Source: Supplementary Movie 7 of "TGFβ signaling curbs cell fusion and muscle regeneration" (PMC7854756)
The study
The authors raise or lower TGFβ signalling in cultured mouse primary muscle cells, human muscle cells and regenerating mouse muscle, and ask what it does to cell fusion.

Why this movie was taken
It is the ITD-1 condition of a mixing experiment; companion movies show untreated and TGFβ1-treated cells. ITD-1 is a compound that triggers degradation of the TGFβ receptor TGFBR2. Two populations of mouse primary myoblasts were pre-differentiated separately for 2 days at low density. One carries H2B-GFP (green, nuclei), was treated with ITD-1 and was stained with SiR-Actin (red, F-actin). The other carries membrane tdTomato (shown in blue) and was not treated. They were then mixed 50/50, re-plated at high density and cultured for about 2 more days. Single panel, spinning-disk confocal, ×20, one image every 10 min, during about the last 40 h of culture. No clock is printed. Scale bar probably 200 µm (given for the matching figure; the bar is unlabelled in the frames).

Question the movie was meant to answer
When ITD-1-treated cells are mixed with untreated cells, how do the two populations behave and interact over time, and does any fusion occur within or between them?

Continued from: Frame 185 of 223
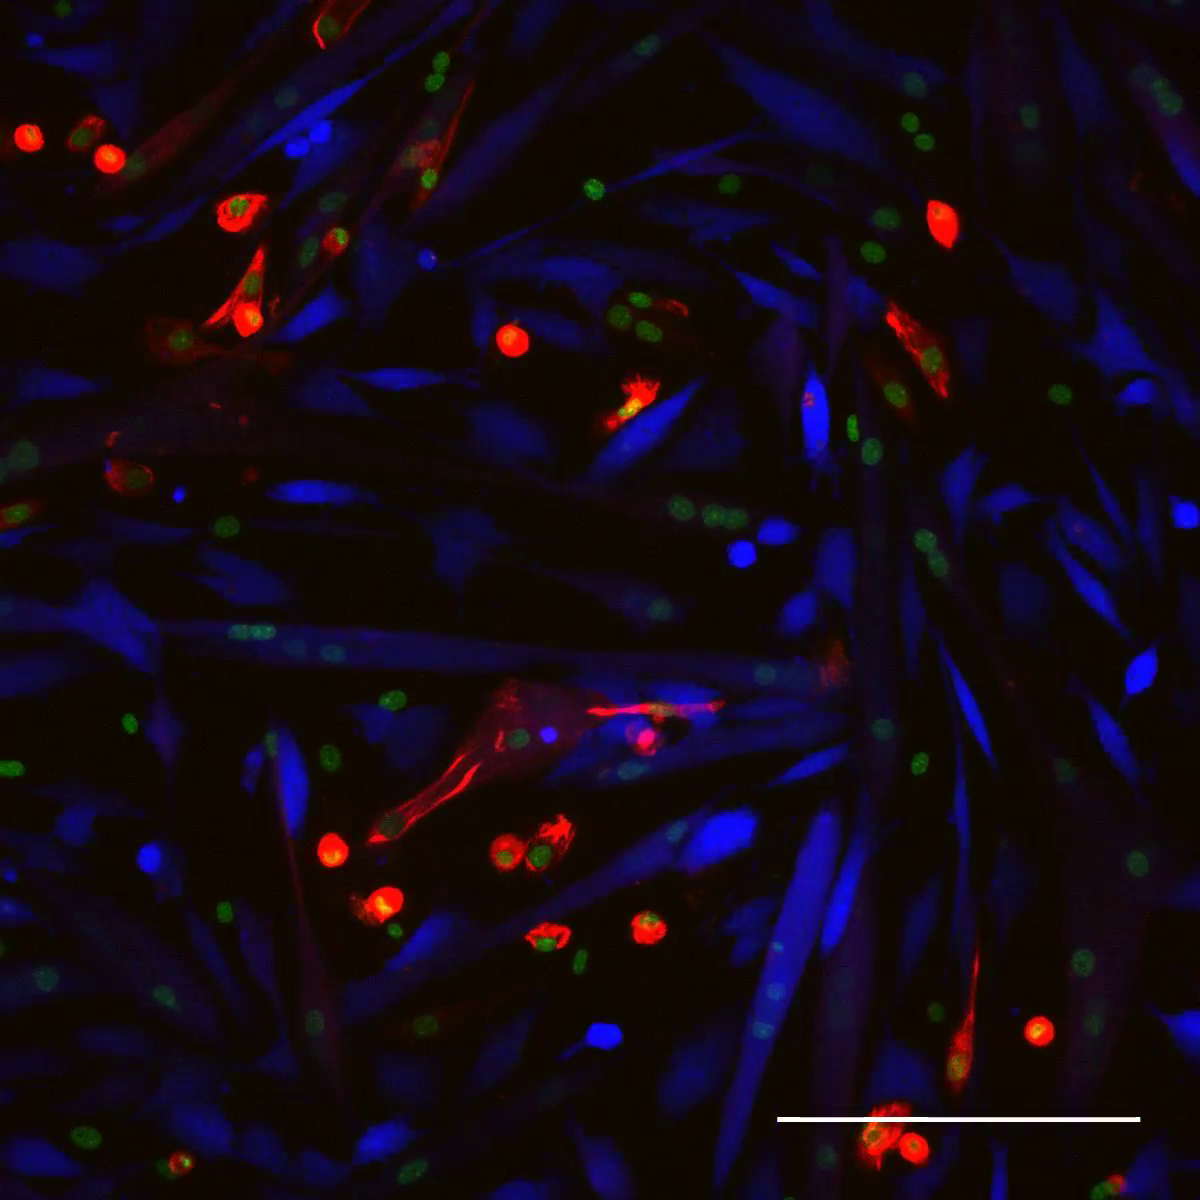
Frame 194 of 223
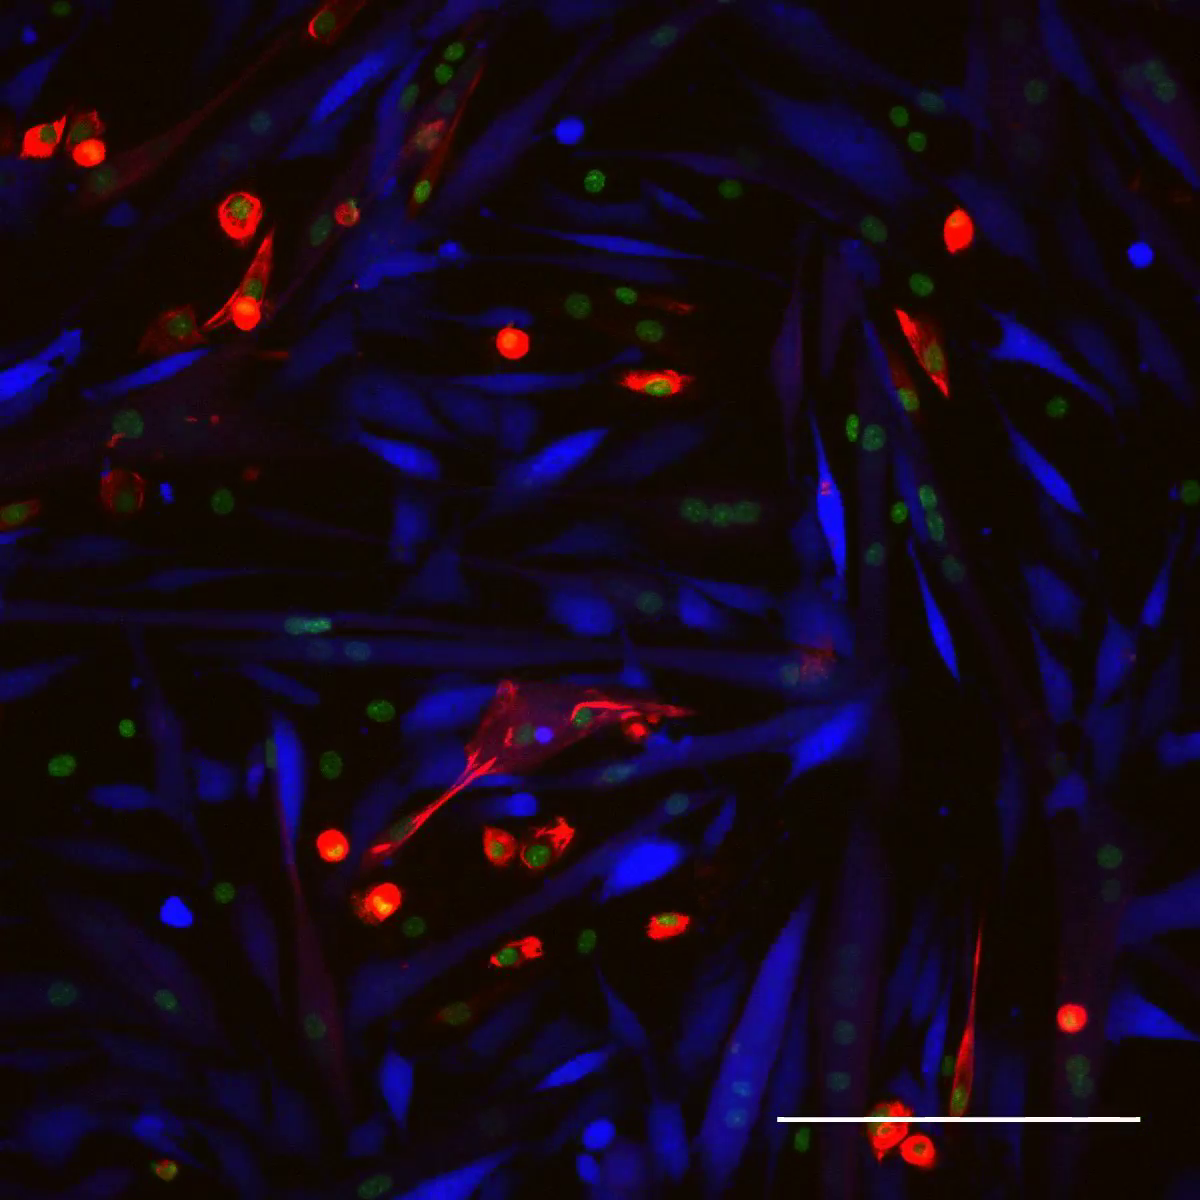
The central actin-stained body is probably a treated syncytium. The GFP nucleus on its right-hand cable moves about 40 µm into the broad main body, mostly within the first hour, while the cable buckles into a curve and its tip draws back. A nucleus crossing the former gap supports a shared cytoplasm, though a neighbouring cell sliding in is possible. The remnant beside it loses tdTomato and breaks into actin specks, so its earlier gain was overlap or a transient wrap.

The lower nucleus in the vertical tube turns back upward; at the end of the interval a GFP nucleus, probably the same one, lies about 75 µm higher than it did 10 minutes earlier. In the lower tdTomato cell, GFP nuclei travel about 50 µm downward as its upper end withdraws, further supporting mixed fusion. The broad left tube now resolves into two strips, with nuclei in each, so its opposed nuclear movements may have been in separate tubes.

Untreated cells keep cycling: a dim, flat cell above that tube rounds up, then two bodies replace it within about 30 minutes. A treated cell parts from its tdTomato spindle without fusing.

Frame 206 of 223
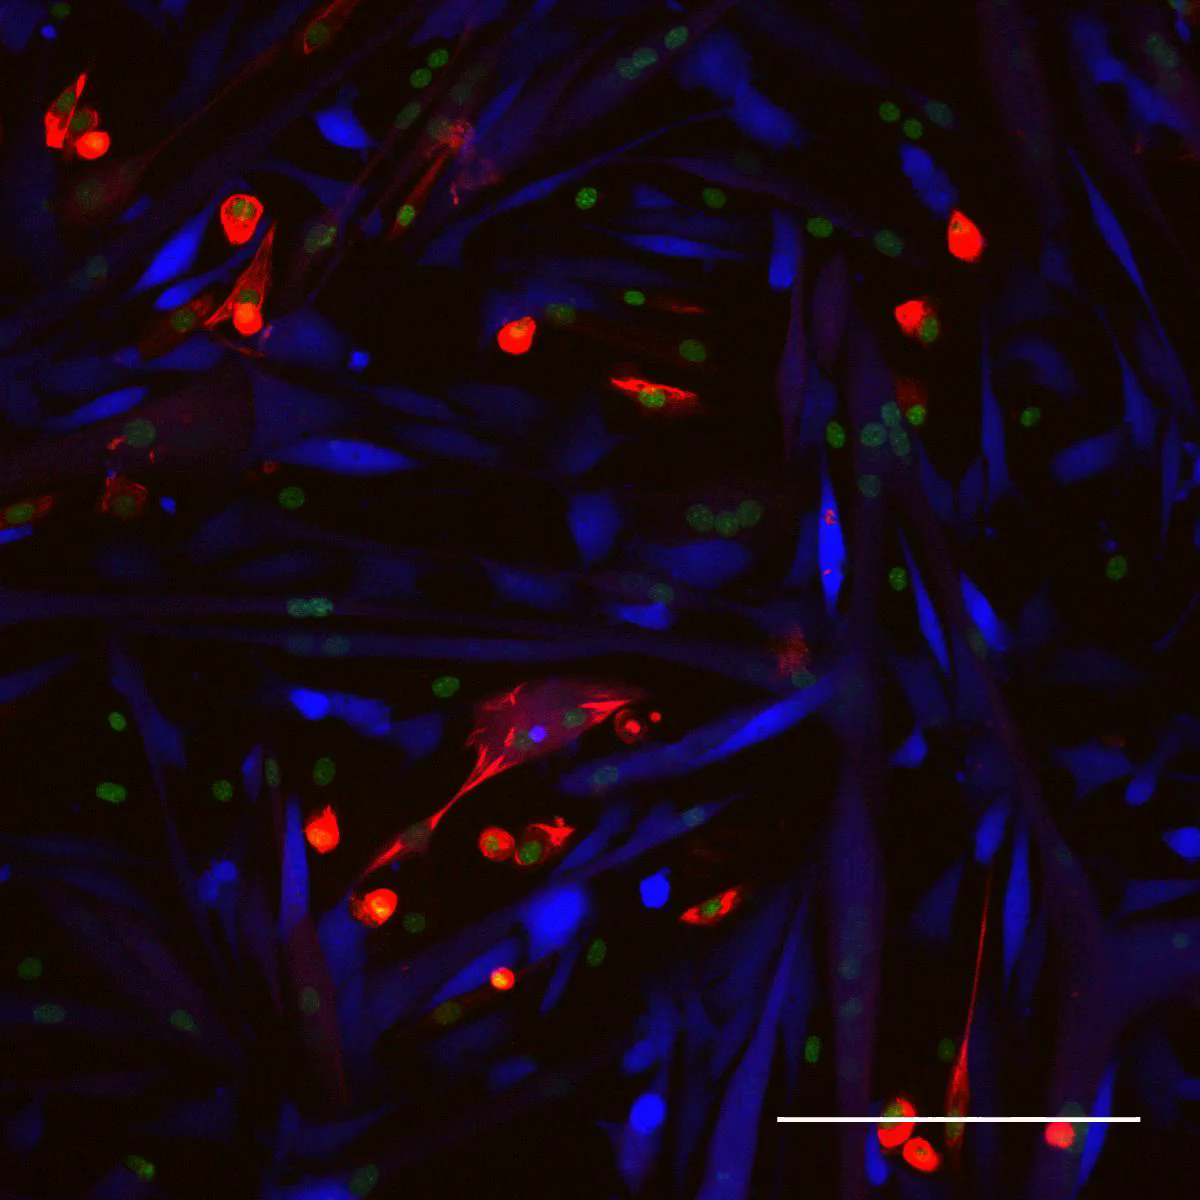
Nuclei from two tubes are probably gathering where the tubes meet. The upper ends of the right-hand and vertical tubes converge; two GFP nuclei climb about 45 µm along the right-hand tube and another advances nearly 40 µm along the vertical one, forming a tight group near a slower nucleus. Motor-driven transport would explain this, and the tips may be fusing, but they could simply touch. Lower down, the leading GFP nucleus of the horizontal tube moves to its junction with the vertical tube, where faint tdTomato begins to bridge the two.

The central treated body keeps three GFP nuclei within one actin-bounded outline as its right-hand tip retracts and its cable shortens into separate bundles. A compact tdTomato body stays beside its nuclei, suggesting engulfed material or something lying on top.

Untreated cells are still dividing: a broad cell near the top rounds into a sphere and gives way to two touching bodies within about 20 minutes.

Other treated cells remain outside myotubes. One stays round while moving about 65 µm along the lower-right tube; below the central body, another shrinks into an actin-bright ball with compact GFP, possibly dying.

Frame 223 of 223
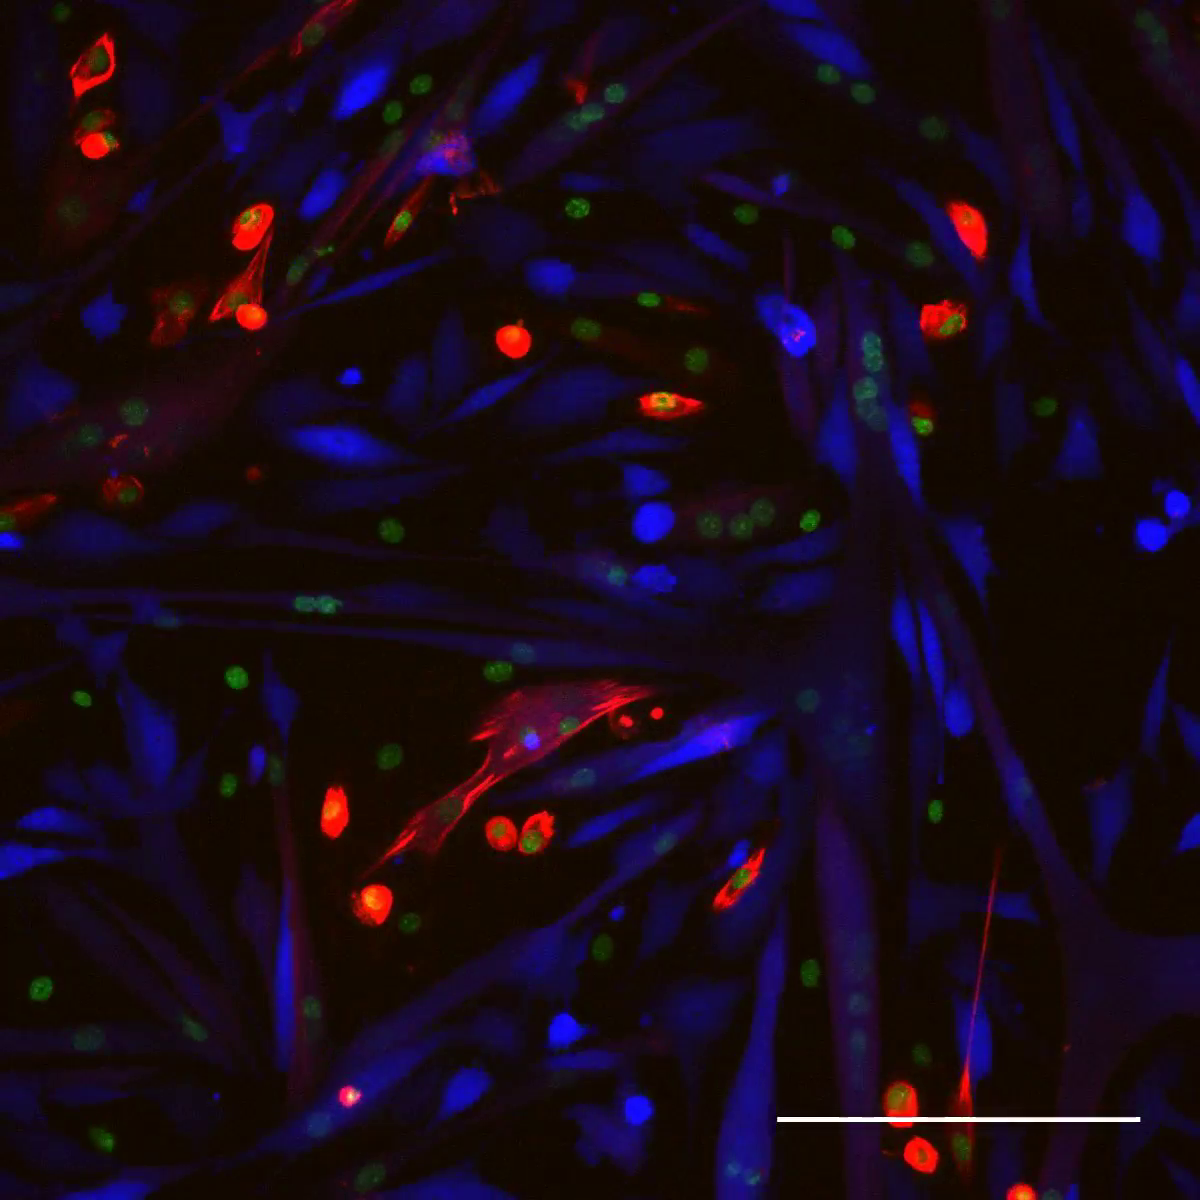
Two shared myotubes have probably fused with each other in the closing hours. For the first 80 minutes or so a diffuse actin-stained patch lies where the horizontal tube above the central body meets the vertical tube. Within about 10 minutes it collapses to a streak on the tip of the bright tdTomato cell, and faint tdTomato then spans the junction around several GFP nuclei with no border left between the two tubes. Rapid loss of the gap fits myotube-myotube fusion, although one tube spreading over the other could look similar. The faint tube rising from the lower edge also abuts this junction but keeps its own outline, so it has not visibly merged. The bright cell retracts about 30 µm carrying the actin signal, perhaps engulfed or stuck on.

Where the vertical and right-hand tubes converge, clustered GFP nuclei advance about 40 µm into a file, supporting shared cytoplasm. The speck-bearing tdTomato cell crawls about 100 µm, still unfused, and several treated cells stay round.

ITD-1-treated cells therefore appear able to fuse with untreated partners and with each other, but selectively; whether ITD-1 increases fusion requires the companion movies.

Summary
Differentiating myoblasts must meet, adhere, remodel cortical actin and merge membranes through Myomaker and Myomerger; the resulting myotubes then position their nuclei. Here mostly single cells attached and spread during the first 3–4 h, then aligned into spindles, and many contacts stayed reversible. At about 5 h a treated nucleus lost its own actin and was enclosed by a tdTomato cell. At 8–9 h a touching pair mixed markers and the GFP nucleus slid into the untreated partner. By 12–14 h a treated spindle merged with a faint tdTomato tube at right, which joined a second tube at about 15 h. At 14–17 h a treated cell's nucleus entered a large treated body and ran some 220 µm along it. Later, tdTomato tubes held several GFP nuclei, which spread, clustered or moved rapidly, and at about 22 h one tube took in a further GFP nucleus. From about 26 h a weakly stained treated cell had become a vertical shared tube, which joined the horizontal tube in the last two hours. Meanwhile many actin-bright treated cells stayed single, some probably died, and some untreated cells apparently divided at about 26–34 h.

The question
The movie answers this partly. Both populations migrate, align and intermingle. Mixed fusion very probably occurs: a nucleus changes hands (frames 28–34 and 49–54), joins existing tubes (71–77, 130–137) and tubes merge (74–94, 206–223). Treated-treated fusion is also probable, best supported by the long nuclear run in the upper left (84–101) and by nuclei in the central body (115, 185–194). Untreated-untreated fusion cannot be judged, because tdTomato cells lack a nuclear marker. The merging membranes were never resolved, and overlap misled several times (101, 126, 148, 167). TGFβ signalling acts as a brake on fusion in other muscle cells (PMC7854724), but this movie alone cannot show that ITD-1 releases it. The untreated and TGFβ1 companion fields start with fewer GFP nuclei (about 75 and 90, against about 115 here), so density confounds a simple comparison.

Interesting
Many actin-bright treated cells stay compact and single, whereas most GFP nuclei in mixed tubes have little surrounding SiR-Actin. Strong cortical actin might block fusion, but the probe stabilises actin, and fusion would dilute it: the actin cap of the first fusing cell vanished within an hour. I am fairly sure of the association, not its cause. Test it by tracking single cells with low-dose Lifeact, then mildly perturbing actin.

Nuclei run and reverse. In the vertical tube one covered about 80 µm in 40 min, then 70 µm back in 20 min (frames 167–185). This suggests switching between kinesin-1 and dynein, which both move nuclei in fly muscle (PMC4270490). I am fairly sure of the movement, less of the motors. Test it with nocodazole, kinesin-1 or dynein inhibition, and photobleaching.

Untreated cells apparently divide late in culture (frames 156–206), whereas the number of GFP nuclei in view stays near 110, so some partners may be too immature to fuse. Confidence in the divisions is good, in their effect on fusion low. Test it with an H2B label in both populations, EdU and myogenin staining.

